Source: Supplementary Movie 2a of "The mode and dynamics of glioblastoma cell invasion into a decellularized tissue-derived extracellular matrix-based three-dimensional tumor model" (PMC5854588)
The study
The authors make a 3D hydrogel from decellularized brain tissue of glioblastoma patients (pdECM, mixed 10:1 by volume with collagen), embed patient-derived glioblastoma cells grown as tumorspheres, and film how cells leave the spheres and move through the matrix. They compare it with plain collagen gel and test inhibitors of matrix-remodelling enzymes.

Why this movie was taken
It is one of a set of close-up movies (2a to 2f) used to look at single disseminated cells in the pdECM hydrogel and relate cell shape to movement. No inhibitor is mentioned for this set. It is a single grey-scale panel that looks like transmitted light, with no fluorescent marker evident; the background is the hydrogel. The frame interval and total duration are not given (invasion assays ran up to 72 h). A white scale bar is visible in the first frame but unlabelled; the related figure gives 100 µm, probably the same here.

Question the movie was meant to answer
How do individual glioblastoma cells change shape and position over time as they move in this matrix?

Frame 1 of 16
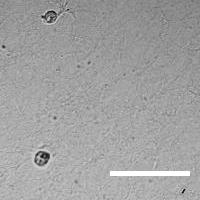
These are single patient-derived glioblastoma cells that have dispersed into a gel of decellularized patient brain matrix mixed with collagen. To move here, a cell normally extends an actin-driven protrusion, grips fibres through integrins and other matrix receptors, then uses myosin contraction to pull its body and nucleus through the mesh. Gliomas in brain tissue are known for a stop-and-go version of this, with a leading process followed by a jump of the soma [PMC5293275]. Cells can also squeeze along as rounded, blebbing bodies, or digest matrix with proteases. The movie tests which shapes accompany displacement in this brain-derived matrix, with no inhibitor mentioned.

At the start, two cells sit in different states. The upper cell is already polarized: its round body, roughly 15–20 µm across if the bar is 100 µm, sends out a process that splays into fine strands. A short dark nub touches its opposite side and could be part of the cell rear or debris in the gel. Some of the strands may be matrix fibres drawn taut by traction rather than cell protrusions; transmitted light cannot separate the two. The lower cell is compact and rounded, with a granular interior and no clear process, so it is probably resting, weakly adherent or between protrusive phases. Mitotic rounding or dying remain possible, and one frame cannot show whether either cell is moving.

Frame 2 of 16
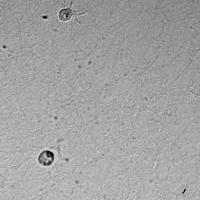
The upper cell has carried its body forward along the side where its process lay, a move of roughly 17 µm, about one cell diameter, after allowing for a slight shared drift of the gel. Its soma now sits near where the earlier process ended, and several short spikes extend ahead and to the sides. This fits the protrude, grip and pull cycle: actin probably drove the leading process, and myosin contraction then drew the nucleus and body along it. Two frames cannot show whether the move was a jump or steady.

The dark nub stayed almost fixed in the gel and is now separated from the cell. It is compact and as dark as other debris in the gel, so it is more likely a particle the cell had been touching than a piece of cell rear shed during detachment.

The lower cell stays round and shifts only about 4 µm in the gel. Faint specks and a thin line have appeared beside it, possibly fine protrusions or fibres, but no connection to the cell is clear.

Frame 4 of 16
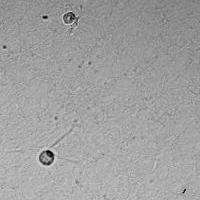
The lower cell has gone from rest to probing, building protrusions without moving its soma. A straight process now reaches roughly 40 µm into the gel, about twice the body's diameter, and a thinner one extends at an angle to it. The larger tip advanced quickly, then more slowly, and appears to fork or fan out, as a protrusion might while testing nearby fibres. Actin polymerization probably drives this growth, perhaps with microtubules supporting the shaft. The faint specks and line I noted beside this cell were probably the tips and a shaft of these processes, only partly in focus. The cell stays round, so any grip at the tips has not yet become effective pulling on the nucleus. Division or death now looks less likely.

The upper cell creeps only about 7 µm further, most of it early, then stalls. Its long front spikes give way to short, irregular protrusions at the front and one flank, perhaps a search for new anchorage. The two cells are in different phases, which suggests intermittent rather than continuous movement.

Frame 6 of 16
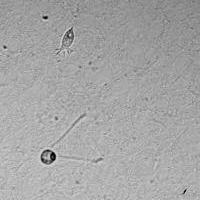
The upper cell has ended its stall with a full protrude-then-jump cycle, turning roughly at right angles to its earlier path. It first bent out a thick, granular arm from the flank where short protrusions had been probing, while the soma stayed put. The soma then moved into that arm, about 23 µm in one frame interval. The cell is now a spindle with fine spikes splayed at the front and a tapered rear. Myosin contraction probably drove the body forward, perhaps squeezing the nucleus through the mesh. This strengthens the stop-and-go reading and suggests the flank protrusions found usable anchorage.

The lower cell keeps investing in protrusions: both processes now reach nearly 60 µm, and the second has a thicker, kinked tip, although changing focus may exaggerate its growth. The soma barely moves, but its dark region shifts from facing the first process to facing the second, perhaps through internal reorganization or rotation. Two diverging anchors may be competing, so no direction has won yet.

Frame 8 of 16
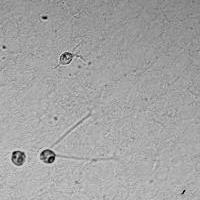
The upper cell makes a second jump and then rounds up while it probes in new directions. Its soma first travels roughly 20 µm along its spindle axis, into the place where its front spikes had been, then only about 7 µm more, now veering sideways. As it rounds, it loses the tapered rear and grows longer, bent or fine processes from its flank, probably releasing old grips and testing new ones. Rounding therefore seems to be a pause between steps in this cell.

The lower cell still does not move, although its processes reach about 65 and 80 µm. The first bends at its tip, then becomes straight again at a slightly different angle, perhaps under tension. Growth alone is not enough to haul the soma.

A third cell enters from beyond the field, leading with a short protrusion, and advances about 25 µm in one interval. It then looks round and lumpy, with no clear process, so long extensions may not be required for displacement. It moves toward the lower cell, but attraction is unproven.

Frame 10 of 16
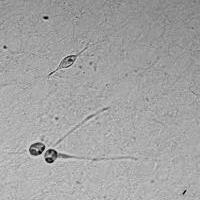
The third cell steps forward by the same protrude-then-jump cycle, compressed into a shorter form. While its soma shifts only about 8 µm, it puts out a protrusion roughly 10 µm long toward the lower cell. The soma then moves about 20 µm to near where that tip lay, and the protrusion disappears. The cell's earlier process-free look was therefore probably a phase between brief protrusions. It now sits beside the lower cell, though contact is not clear.

The lower cell's processes grow to about 85 and nearly 100 µm, yet its soma barely moves. One process now widens abruptly into a cone at its base and the other swells mid-shaft, suggesting cytoplasm is entering them. The cone could precede somal movement along that process: in rat brain, a glioma cell's leading process dilates near the soma before the body follows [PMC5293275].

The upper cell ends its rounded phase as a bipolar spindle, nearly 60 µm from tip to tip, but its soma shifts only about 4 µm. Opposed grips probably balance, so a spindle shape alone does not ensure movement.

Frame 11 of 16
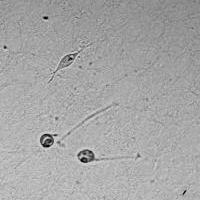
The lower cell has probably resolved its long stall with a large jump along one process. Its soma moves about 43 µm in one interval, while the process tip stays almost fixed and flares into a small triangle. The remaining process shortens from nearly 100 to about 55 µm, as expected if the tip grips matrix while myosin contraction draws the nucleus and body forward. The cone seen earlier fits cytoplasm entering the path first.

The other process does not follow: its tip advances roughly 10 µm, while its near end now lies about 10 µm further along its own line, with no visible link to the jumped soma. It may be severed, joined by a thread out of focus, or never have belonged to this cell, so my competing-anchors idea is weaker. The third cell moves about 16 µm toward its base and extends a short protrusion. The two round cells could have swapped places between frames, but the third cell would then have had to leap about 60 µm and take over the coned process, so a swap is the less likely reading.

The upper cell lengthens to nearly 70 µm, with spikes at its lower end, but its soma stays put, still apparently held by opposed grips.

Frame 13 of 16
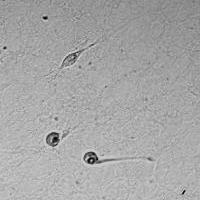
The lower cell starts another cycle after its jump. Its oval soma rounds up and shifts only about 6 µm, while its process tip, previously nearly fixed, advances roughly 15–20 µm and forms a narrow swelling. The process, thinned just after the jump, thickens again at its base, so cytoplasm may be entering it once more.

Beside the third cell, the long detached-looking process pulls back about 10 µm at its far tip, then largely disappears within one interval. A short pale cone and faint line remain next to that cell. Fast retraction toward the cell, perhaps after its adhesions failed, would fit, though collapse or loss of focus could look similar. The cone could be the retracted remnant, which would make this process the neighbouring round cell's, or simply that cell's own short protrusion, since it was already probing from this flank. Ownership therefore stays open. That soma moves about 8 µm toward it.

The upper cell's tug-of-war begins to tip. Its lower end frays into fine strands, possibly retraction fibres, before the soma moves about 4 µm toward the lengthening, thicker upper process. Rear release may be limiting movement here.

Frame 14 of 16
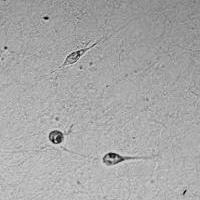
The lower cell completes a second jump along the same process, so its cycle of extending a tip, filling the base and then hauling the soma now repeats. The soma moves roughly 25 µm in one interval, while the process shortens from about 65 to 40 µm and its faint tip stays nearly fixed in the gel. The round body is now a teardrop tapering into the process, as expected if a gripped tip resists myosin-driven pulling and the body is being squeezed forward. The thickened base seen before again preceded movement.

The third cell remains round and moves only about 4 µm, but its pale cone has become a thin, bent process. A new fine line runs from beneath it along the lower cell's former path. It is clear for about 30 µm, and a fainter trace continues almost to the lower cell's rear. It could be a new protrusion, a thread trailed by the lower cell or a tensed fibre.

The upper cell advances another 4 µm or so, as its rear narrows and leaves fine strands behind, supporting gradual rear release.

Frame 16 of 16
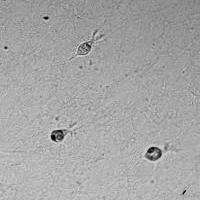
The lower and upper cells both jump, showing that the same cell can repeat the protrude, grip and pull cycle. The lower cell's soma advances about 15 µm as a spindle while its process tip stays nearly fixed, then about 38 µm more to reach that former tip site. It ends almost round, with a pointed rear and faint new protrusions ahead, probably probing for its next anchor.

The upper cell first pauses as its front retracts to a dark knob and its rear strands fade. Its soma then moves about 18 µm, rounds up and extends a forked front while the shortened tail follows. Rear release before the jump fits the tug-of-war idea, with myosin probably pulling.

The third cell hardly moves. Its fine lower line briefly thickens near the cell into a bulbous process, with a faint trace running on to the lower cell's rear, then largely vanishes as that cell jumps away. A cell process is now likelier than a fibre, either the third cell's own protrusion or a tether trailed by the lower cell. Its other process, on the upper flank, shrinks to a stub and then regrows as a splayed cone. Processes can therefore be abandoned or rebuilt without moving the soma.

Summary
Single glioblastoma cells cross this brain-derived matrix in steps. A cell extends processes, probably by actin growth, one tip holds in the gel, and the soma is then drawn along it, probably by myosin. The frame interval is unknown, so times are frame numbers, and distances assume a 100 µm bar.

The upper cell moved along its first process (frames 1–2), stalled (4), turned and jumped (6–8), then stayed almost in place as a bipolar spindle (10–13). Its rear frayed and released before it stepped along the opposite process (14–16). It ended only about 60 µm from its start.

The lower cell kept a round, nearly stationary body while growing processes up to nearly 100 µm long (4–10). It then jumped repeatedly along one of them (11–16), covering about 130 µm and reaching the former tip site. This assumes it did not swap identity with the third cell between frames 10 and 11; a swap would need a leap of about 60 µm and is less likely. The third cell entered by frame 8, made short protrude-and-jump steps, then slowed beside the other process, which was lost by 13.

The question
Partly answered. The cells alternate between round, round with processes, and spindle or teardrop shapes, and position changes in bursts. Frames 4 to 10 show that long processes alone do not move the lower soma; 11 to 16 show it advancing along one of them. Frames 10 and 13 show that a spindle can stall, while frame 16 shows the upper cell displaced after rear release. Shape alone therefore predicts movement poorly. A filled process base, a fixed tip and a freed rear are better clues here, though none is sufficient: in companion movie 2d a round cell keeps a cone-shaped base through all eight frames without moving. Three cells, no known interval, uncertain process ownership and no molecular label prevent speeds, mechanism or generality from being established, and without a collagen comparison the matrix's own effect remains unknown.

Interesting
First, the lower cell's process widened at its base before jumps (frames 10 and 13) and thinned between them. Cytoplasm may prime the path before the nucleus follows, as described for a glioma cell in rat brain [PMC5293275] and for migrating cortical neurons [PMC5532600]. A cell in companion movie 2c also fills its process before its soma advances. I am moderately confident of the sequence, less so of the cause. Nuclear and myosin reporters, bead-based traction maps and acute myosin inhibition would test it.

Second, the upper cell stalled with processes at both ends until its rear frayed (10–16). A spindle cell in companion movie 2b also stalls for many frames, shortens its rear process, then jumps and rounds up. Rear adhesion may limit speed. Confidence is moderate for these two cells. Cutting the rear process with a laser should trigger an early jump; labelled adhesions and fibres would show what releases.

Third, both long processes seemed to arise from the lower cell in frame 4, before the third cell was visible, yet one stayed beside the other round cell after the jump and then vanished. It could be a severed process, a hidden neighbour's process, or one abandoned after contact. A brief line between the two cells in frames 14–15 might likewise be a trailing tether or a new protrusion. Confidence is low. Mixing cells with different membrane labels and imaging in depth would settle ownership and show whether contact changes direction.

